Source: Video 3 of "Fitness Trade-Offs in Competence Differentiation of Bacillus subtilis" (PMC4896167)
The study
In stationary phase, some B. subtilis cells switch randomly and temporarily into the state of competence for DNA uptake (K-state). The authors compare cells and strains that do or do not enter this state, with and without short antibiotic treatment.

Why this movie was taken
It follows single cells through or after rifampicin, which inhibits transcription. Reporter strain BD2711 (PcomK-gfp) was grown to 2 h after entry into stationary phase, diluted and held under a gel pad in a flow chamber at 37°C. Medium with rifampicin (10 or 15 µg/ml; the paper gives both) flowed for 1 h, then medium without drug. Single panel: DIC in grey merged with GFP shown in orange. Orange marks K-state cells; the GFP is stable, so it can outlast the state. Images were taken every 10 min; it is not stated whether the first frame is before, during or after the drug. No clock or scale bar.

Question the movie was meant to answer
What becomes of orange and non-orange cells around a transient rifampicin exposure?

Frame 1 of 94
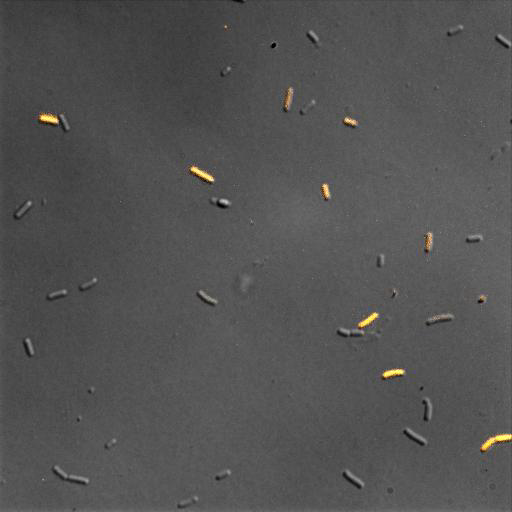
These are stationary-phase *Bacillus subtilis* rods that share a genome but sit in two physiological states. ComK activates its own promoter. In most cells the MecA–ClpCP protease keeps ComK too low to do so, but when noise lifts it past a threshold, the loop locks on and the cell enters the K-state. From other work, such cells build DNA-uptake machinery and temporarily stop replicating and dividing. Rifampicin blocks RNA polymerase early in transcription, so the test is whether this idling helps cells outlast the drug, and what it costs them in regrowth afterwards.

Here the population is still sparse, with single rods and a few end-to-end pairs and no microcolonies, so little growth has occurred under the pad. Roughly a third of the rods carry PcomK-gfp signal, and a non-expressing rod lies right against a bright one, as expected if each cell switches independently. Expression ranges from intense to barely detectable; weak cells may be entering the state, leaving it, or diluting old, stable GFP. One pair shines in both cells, perhaps sisters that inherited high ComK. Faint, ghost-like remnants beside some rods could be lysed cells. One frame cannot show who is viable or whether rifampicin is already present.

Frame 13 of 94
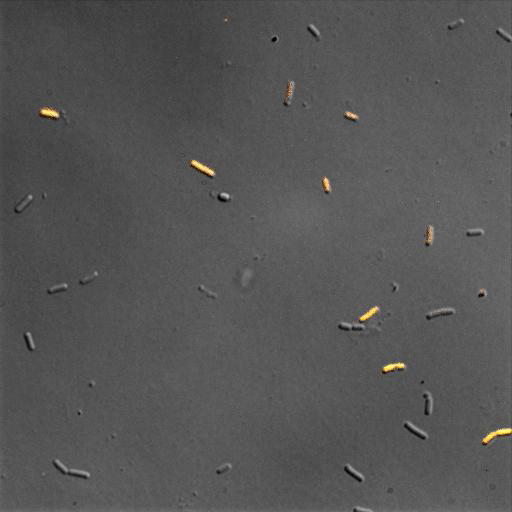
Over about two hours, a subset of the non-expressing rods lyses while the population as a whole stays arrested: no rod clearly elongates or divides. Roughly seven of these cells fade to thin ghosts or vanish, including the neighbour of a bright K-state cell, which collapses within the first 10 minutes. Their DIC contrast drops as dense cytoplasm escapes, which supports reading the earlier remnants as lysed cells. The deaths are staggered; three come within about 20 minutes, while one curved rod thins gradually over half an hour or more. Wall-degrading autolysins acting on cells that can no longer maintain their envelope are a probable cause, whether from rifampicin, starvation or stationary-phase toxins.

The clearly PcomK-gfp-positive rods keep most of their signal, but this does not mean all are intact. The fluorescence overlay is missing at one time point about 40 minutes in, exposing the cell bodies: most K-state cells look as solid as non-expressing rods, yet the bright one touching a non-expressing pair is already a pale, thin ghost. Stable GFP has probably stayed trapped inside its wall after much of its dense cytoplasm was lost, although tilt or defocus could also lower its contrast. The contrast between groups still fits K-state protection, but numbers are small and most non-expressing rods also remain intact. Regrowth will be the real test.

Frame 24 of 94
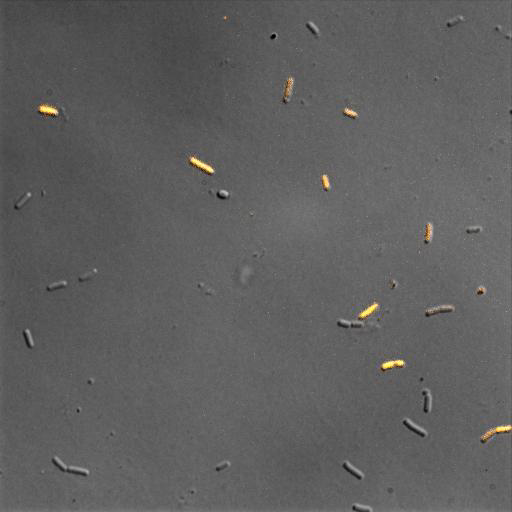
Arrest continues for nearly two more hours, but lysis slows: one non-expressing rod near the field edge collapses into small remnants, an already faded rod breaks down to specks, and a few others lose contrast. No cell clearly elongates or divides. If the drug hour fell early, the survivors are in a long lag, perhaps because RNA and protein synthesis must be rebuilt; cells that are dead but intact would look the same.

The K-state group now shows a cell losing its label. In the end-to-end pair, one cell loses about half of its PcomK-gfp signal over roughly the last 70 minutes, and its partner dims by about a quarter, while the other bright cells hold steady. Bleaching should dim every bright cell, and dilution needs growth, so GFP is probably leaking through failing membranes or being degraded, further along in one sister than in the other. Both outlines persist, so an outline does not guarantee an intact cell.

Weak signals rise slightly, even in a small remnant, so this need not mean new *comK* transcription; the earlier dimming was probably measurement variation.

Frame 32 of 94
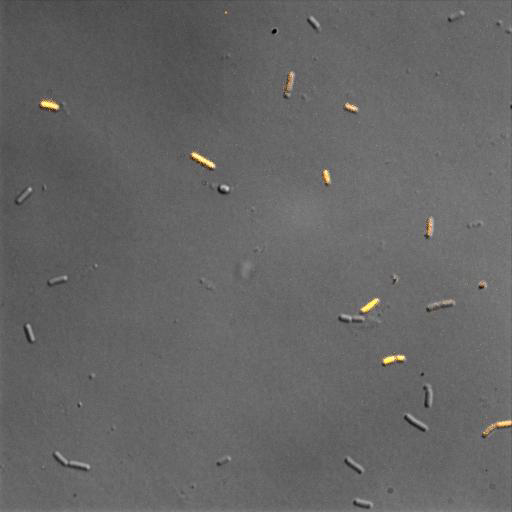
Slow attrition continues, with no regrowth: over 80 minutes no rod clearly elongates or divides, and two more non-expressing cells collapse. The short rod near the right edge loses its outline first and becomes a faint beaded ghost. Later the already pale rod beside an intact neighbour breaks down to specks. Both had lost contrast beforehand, so rupture probably finishes a decline begun hours earlier, such as continuing autolysin activity on a wall the cell no longer repairs.

K-state cells are not exempt. In the end-to-end pair, both cells lose more PcomK-gfp signal, then level off about midway through the interval with faint signal in one and moderate signal in the other. Bright cells elsewhere dim only slightly, so leakage or proteolysis is probably specific to this pair, whose cells may be sisters sharing a history. The bright notched rod in the lower part of the field changes differently: a gap at its middle has deepened over the hours until the signal there is about half that at its ends. This could be cytoplasm drawing back from a half-built division site in a cell with low turgor, or very slow constriction. Most K-state cells keep their outlines, but without growth this shows persistence of the cell body rather than survival.

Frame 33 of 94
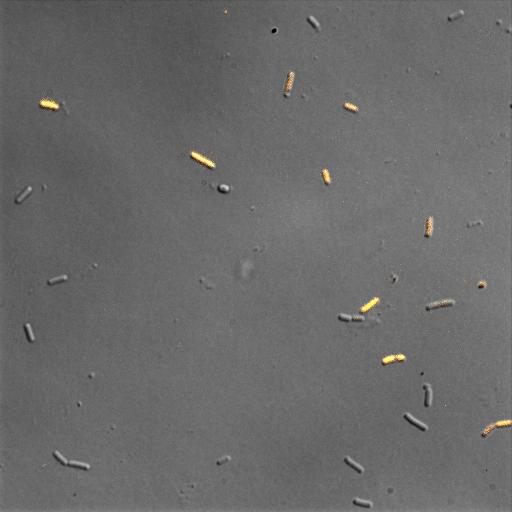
The population stays arrested over these ten minutes: no rod clearly lengthens, divides or lyses, and the remnants of cells that collapsed earlier stay where they were. A dividing *B. subtilis* cell in rich medium at 37°C would grow measurably in this time, so the intact rods are still in deep lag or already dead.

The K-state cells keep their outlines, and the strongest PcomK-gfp signals hold. The already fading, bent cell of the pair at the field edge looks slightly patchier, but its change is no larger than the flicker in other weak cells, so continuing GFP loss there is only possible. Faint specks of signal over the rod beside a bright cell are equally uncertain and do not show that it has switched on *comK*. Failure therefore remains sporadic, with no new evidence separating K-state survival from mere persistence of the cell body.

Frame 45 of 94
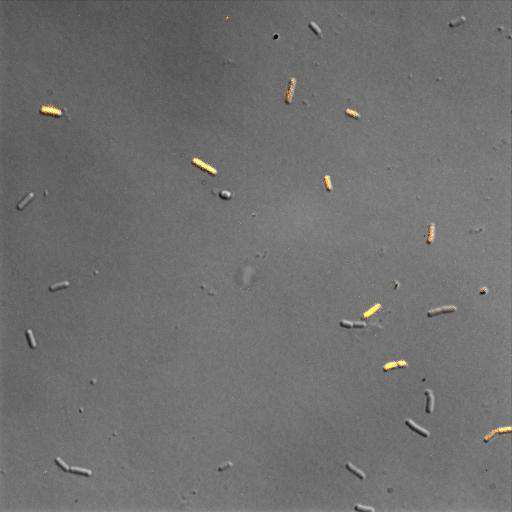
The population stays in deep arrest for another two hours. No rod clearly lengthens, divides or newly lyses, so the attrition has nearly stopped, perhaps because the cells with the weakest envelopes have already gone. More than seven hours in, the intact rods are either in a very long lag or dead with their walls still standing.

The fluorescence overlay drops out again for one time point in every cell at once, an acquisition gap rather than a GFP change, and it exposes the K-state cells' bodies. Most still look as solid as the non-expressing rods. The bright one touching the non-expressing pair is a pale, thin ghost, just as it was in the gap about 40 minutes into the movie, so it has neither recovered nor deteriorated visibly in more than five hours. Its strong PcomK-gfp signal then returns, which fits stable GFP held inside a wall that has lost much of its dense contents. Bright GFP therefore says little about cell condition, and K-state protection is easily overestimated from it.

The notched K-state cell, by contrast, keeps a solid body in both halves with a distinct gap between them, so its halves have drawn apart without either one lysing.

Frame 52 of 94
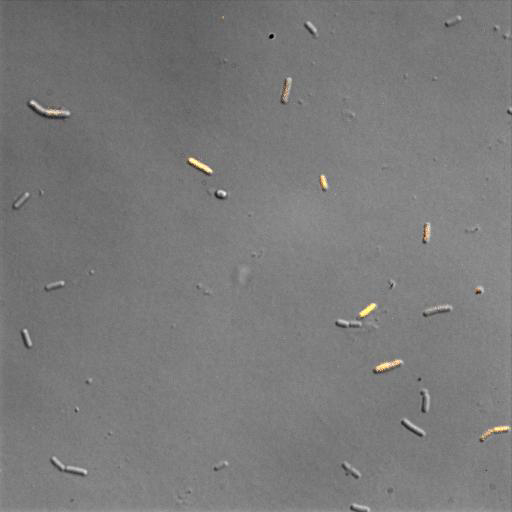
The long arrest breaks, and the first cells to resume growth are K-state cells. The earliest sign is in the bright, notched rod in the lower part of the field: the gap at its middle, which had deepened for hours, fills in within about 10 minutes at 7.5 h, probably as turgor and cytoplasm recover. The bright rod beside its lysed neighbour's remains then begins to lengthen at about 8 h, roughly doubles in about 30 minutes and bends as it elongates, so it has restored RNA, protein and wall synthesis. Its PcomK-gfp signal falls steeply as it grows. Cells that do not grow also look somewhat dimmer as the grey image brightens, but far less, so the rest fits stable GFP diluted with little replacement; this cell has probably left the K-state. Its residual signal is strongest in one stretch, although free GFP should spread evenly, so new septa or an overlay threshold may contribute.

The notched rod is also starting to lengthen and dim, about 20–30 minutes behind, so lag differs between cells. Another K-state cell instead loses both its body and its GFP within the last 10 minutes, leaving a faint ghost: abrupt lysis after hours intact. Non-expressing rods still show no growth. This fits a K-state survival advantage, but only two cells have resumed so far.

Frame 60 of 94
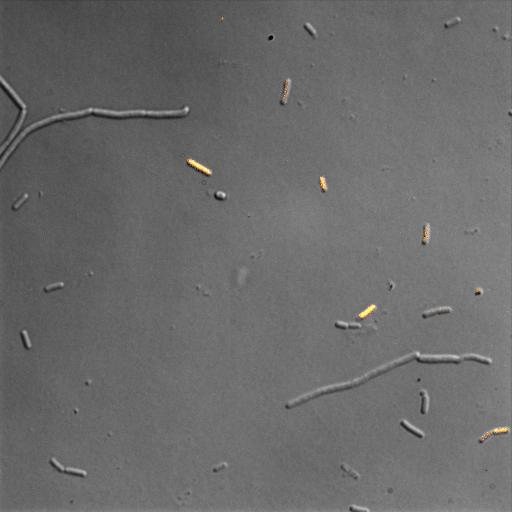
The two recovering K-state cells are now in full exponential growth, each doubling in length in roughly 25 minutes. The lower one lags by about 20–30 minutes, then keeps a similar pace. Medium that supports this growth bathes the whole field, so the other rods are held back by their own condition: very deep lag or death. Rifampicin-resistant mutants are rare, so two here would be improbable; tolerance is likelier.

PcomK-gfp drops below the display threshold within the first 30–40 minutes, which fits dilution and little new *comK* expression. These descendants are therefore unlabelled yet K-state-derived. The daughters stay joined, and kinks mark their junctions as growing chains push against the pad and fold. One half of the lower chain remains a long stretch without clear septa, so division probably trails elongation there.

Other bright K-state cells still do not grow, and no initially non-expressing rod resumes. One near the bottom edge turns pale and ghostlike, so late lysis continues.

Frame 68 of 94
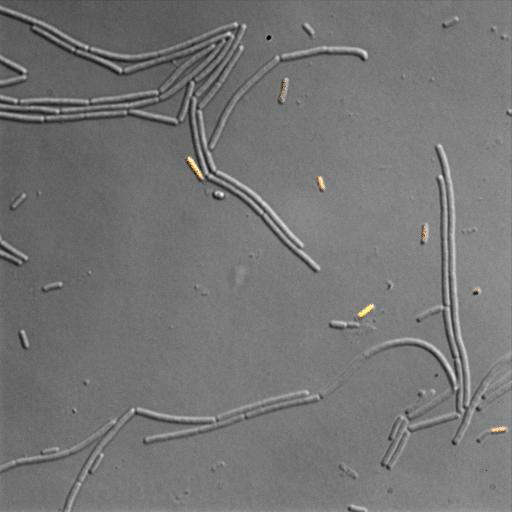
The two K-state-derived lineages keep growing exponentially: the lower one still doubles roughly every 25–30 minutes. Division has caught up with elongation, because septa now cut the filaments into fairly regular cells. The daughters stay attached, probably because autolysins have not yet cleaved the shared septal wall. Growth along the whole chain therefore builds compression, and the chain buckles and folds at its junctions into parallel bundles. One pale, thin stretch of the lower chain comes and goes, so it has more likely lifted out of focus than lysed.

Initially non-expressing cells now start to recover too. In the unlabelled pair beside the bright ghost, one cell lengthens by about a third over the last 30 minutes, after nearly 11 hours at constant length and before any chain touches it. Its partner does not change, which argues against swelling from a shared cause or a focus shift. A curved unlabelled rod struck by the lower chain may also be lengthening, but it tilts out of focus. Recovery is therefore not confined to K-state cells; in this field it simply comes about two and a half hours later without the label.

The advancing chains shove other dormant rods aside: they part another unlabelled pair and rotate a bright K-state cell, which is displacement, not regrowth. In the K-state pair at the field edge, the bent cell loses its visible PcomK-gfp within about 10 minutes and turns pale, so failure continues within the K-state group as well.

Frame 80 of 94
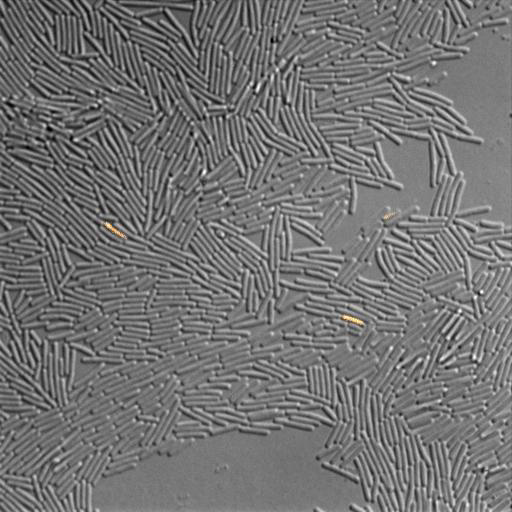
The growing lineages expand from folded chains into a nearly continuous sheet within two hours. The two K-state-derived ones make up most of it, and some of the cells at the left may descend from cells outside the field, so not all can be assigned. The chains break into free ends and many separate rods, roughly half their earlier length: division has outpaced elongation, and autolysins are probably now cleaving the septal walls. Growth pressure packs the rods into aligned domains, and some overlap at upper left suggests they are starting to pile up.

Non-expressing cells contribute as well. The recovering cell of the unlabelled pair doubles in roughly 25–30 minutes, a K-state-like pace, then divides and its daughters separate, while its partner stays inert. A second unlabelled rod, at the left, slowly becomes about a third longer before the sheet reaches it, and the curved rod near the lower chain comes back into focus longer and septate, so it has probably recovered too. Most other unlabelled rods show no growth before they are engulfed, and crowding now hides any later recovery.

No descendant shows visible PcomK-gfp, consistent with exponential growth without detectable re-entry into the K-state. The two brightest original K-state cells, one of them the pale ghost, never lengthen. A small one abruptly loses both signal and body, and the last labelled cell of the edge pair loses its signal within 10 minutes as a chain pushes it. K-state entry therefore neither guaranteed recovery nor was required for it.

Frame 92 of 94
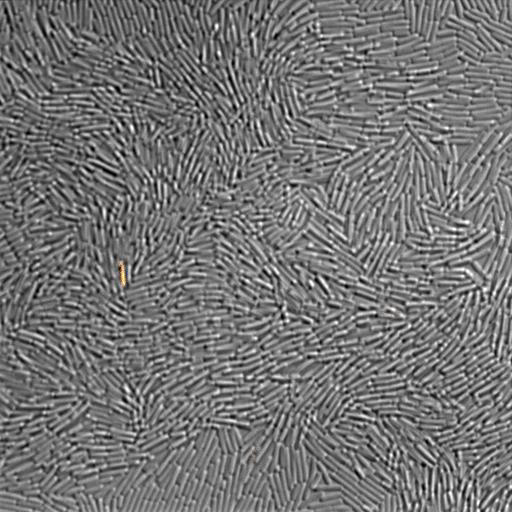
The population, mostly K-state-derived, fills the last open space within about 40 minutes, then increasingly grows upward. Rods overlap and blur, starting in the oldest, densest region, while patches at the lower and right edges still look like single layers. The rods also look shorter, probably because crowded cells slow elongation before division, although tilted cells would look shorter too. Lateral flow carries and rotates the brightest original K-state cell early, then slows markedly. This fits stacking, slower growth or balanced pressure.

That cell never lengthens and keeps strong PcomK-gfp signal about 15 hours in, so it is still dormant, or dead with GFP trapped inside its wall. The other bright non-grower, the cell that was already a pale ghost near the start, fades over about an hour and is lost, and a weak one follows. The persistent signal in the first argues against bleaching alone; final rupture of the ghost's wall, proteolysis or burial under neighbours is likelier. Near the bottom, faint signal outlines a rod within a growing packet for about an hour and a half. No labelled cell can be followed to that place, so weak, brief *comK* activity in a descendant is possible, but an old labelled cell carried in, or autofluorescence, would look the same.

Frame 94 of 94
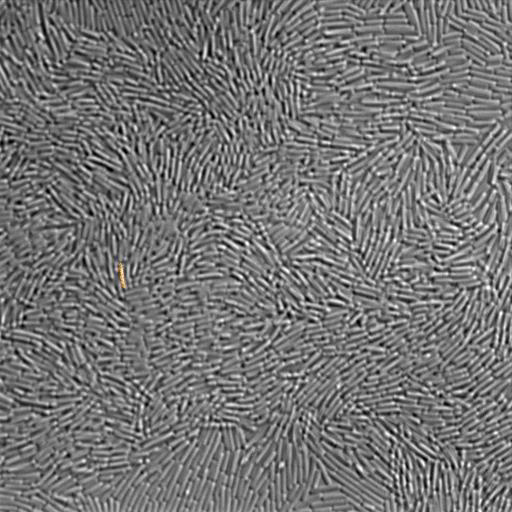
The population is still growing into a space with no lateral room left, so it keeps thickening. Over these 20 minutes, rods toward the right side that had lain in clear parallel packets overlap and blur more, while patches at the upper right and bottom still resemble single layers. Packets shift by less than about a cell length, so stacking probably absorbs much of the new mass.

The brightest original K-state cell barely moves, does not clearly lengthen and keeps its PcomK-gfp signal, so dormancy and death remain indistinguishable. The faint rod-shaped signal near the bottom disappears; overgrowth, dilution or loss of focus could all hide it, so its source stays open.

Overall, two K-state cells outlasted the exposure and, after roughly eight hours' lag, founded much of this population. At least one initially non-expressing cell, and probably two more, also resumed growth, but only after about 11 hours. That fits a K-state advantage in the speed or odds of recovery rather than an exclusive ability to survive. Many K-state cells failed, and a handful of recoveries in one field cannot establish a frequency.

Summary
Stationary-phase *B. subtilis* cells split into two states because ComK activates its own promoter: most stay off, while some lock into the K-state, marked by PcomK-gfp. At the start about a third of the rods carried signal. In the first 2 h roughly seven non-expressing cells lysed, then lysis slowed to occasional collapses by about 5 h. No rod visibly grew for about 8 h. Some K-state cells also failed, losing GFP or lysing, and one bright cell was already a pale ghost 40 minutes in.

At about 8–8.5 h two K-state cells began to elongate, 20–30 minutes apart; in one, a mid-cell gap had closed shortly before. Their PcomK-gfp signal faded as growth diluted the stable GFP. They doubled about every 25–30 minutes, first as long joined chains; septation and separation into shorter rods followed. At about 11 h an initially non-expressing cell also began to grow and later divided; a second lengthened slowly and a third probably recovered. By about 13 h the descendants, possibly with some from outside the field, formed a nearly continuous sheet, which stacked upward increasingly by about 15 h. A bright founding-generation cell still had not grown at 15.5 h.

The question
The movie answers partly. Non-expressing rods lysed early and often (frames 1–32), and the few that resumed growth did so late (from about frame 66). K-state cells kept their outlines more often, and two resumed first (frames 49–52). Several others stayed dormant, lost GFP or lysed, so the K-state was neither sufficient nor necessary for recovery. In a companion movie (Video2.AVI, drug not identified), unlabelled rods also regrow beside labelled ones. Earlier K-state recovery is notable because other work describes the K-state as growth-arrested and tolerant (PMC5118428), so its arrest need not mean the longest lag after stress. Two early and one to three late recoveries are too few for a rate. The drug's timing and identity are uncertain and there is no untreated control, so neither the lysis nor the long lag can be assigned to rifampicin.

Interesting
1. One non-expressing cell may have been sporulating. Its refractile oval body outlasts the smaller attached part (frames 1–68), as when a mother cell lyses and frees a spore. It did not visibly germinate. Confidence is moderate, since a rounded dying cell could look similar. A sporulation reporter, or adding L-alanine to trigger germination, would test this.

2. The recoveries came in two clusters: two K-state cells near 8 h, then one to three non-expressing cells near 11 h, when growing chains were spreading through the field. The second cluster could reflect a longer intrinsic lag, or a signal or condition change from growing neighbours. Confidence is low with so few cells. Tracking many isolated cells, with and without growing neighbours, would separate these.

3. GFP brightness did not track cell condition: a cell that was a pale ghost within 40 minutes stayed bright for about 13 h, while some cells with outlines dimmed, and the brightest survivor did not regrow. GFP may be trapped, leak or be degraded independently of viability. Confidence is moderate. Propidium iodide and a membrane-potential dye would test it.

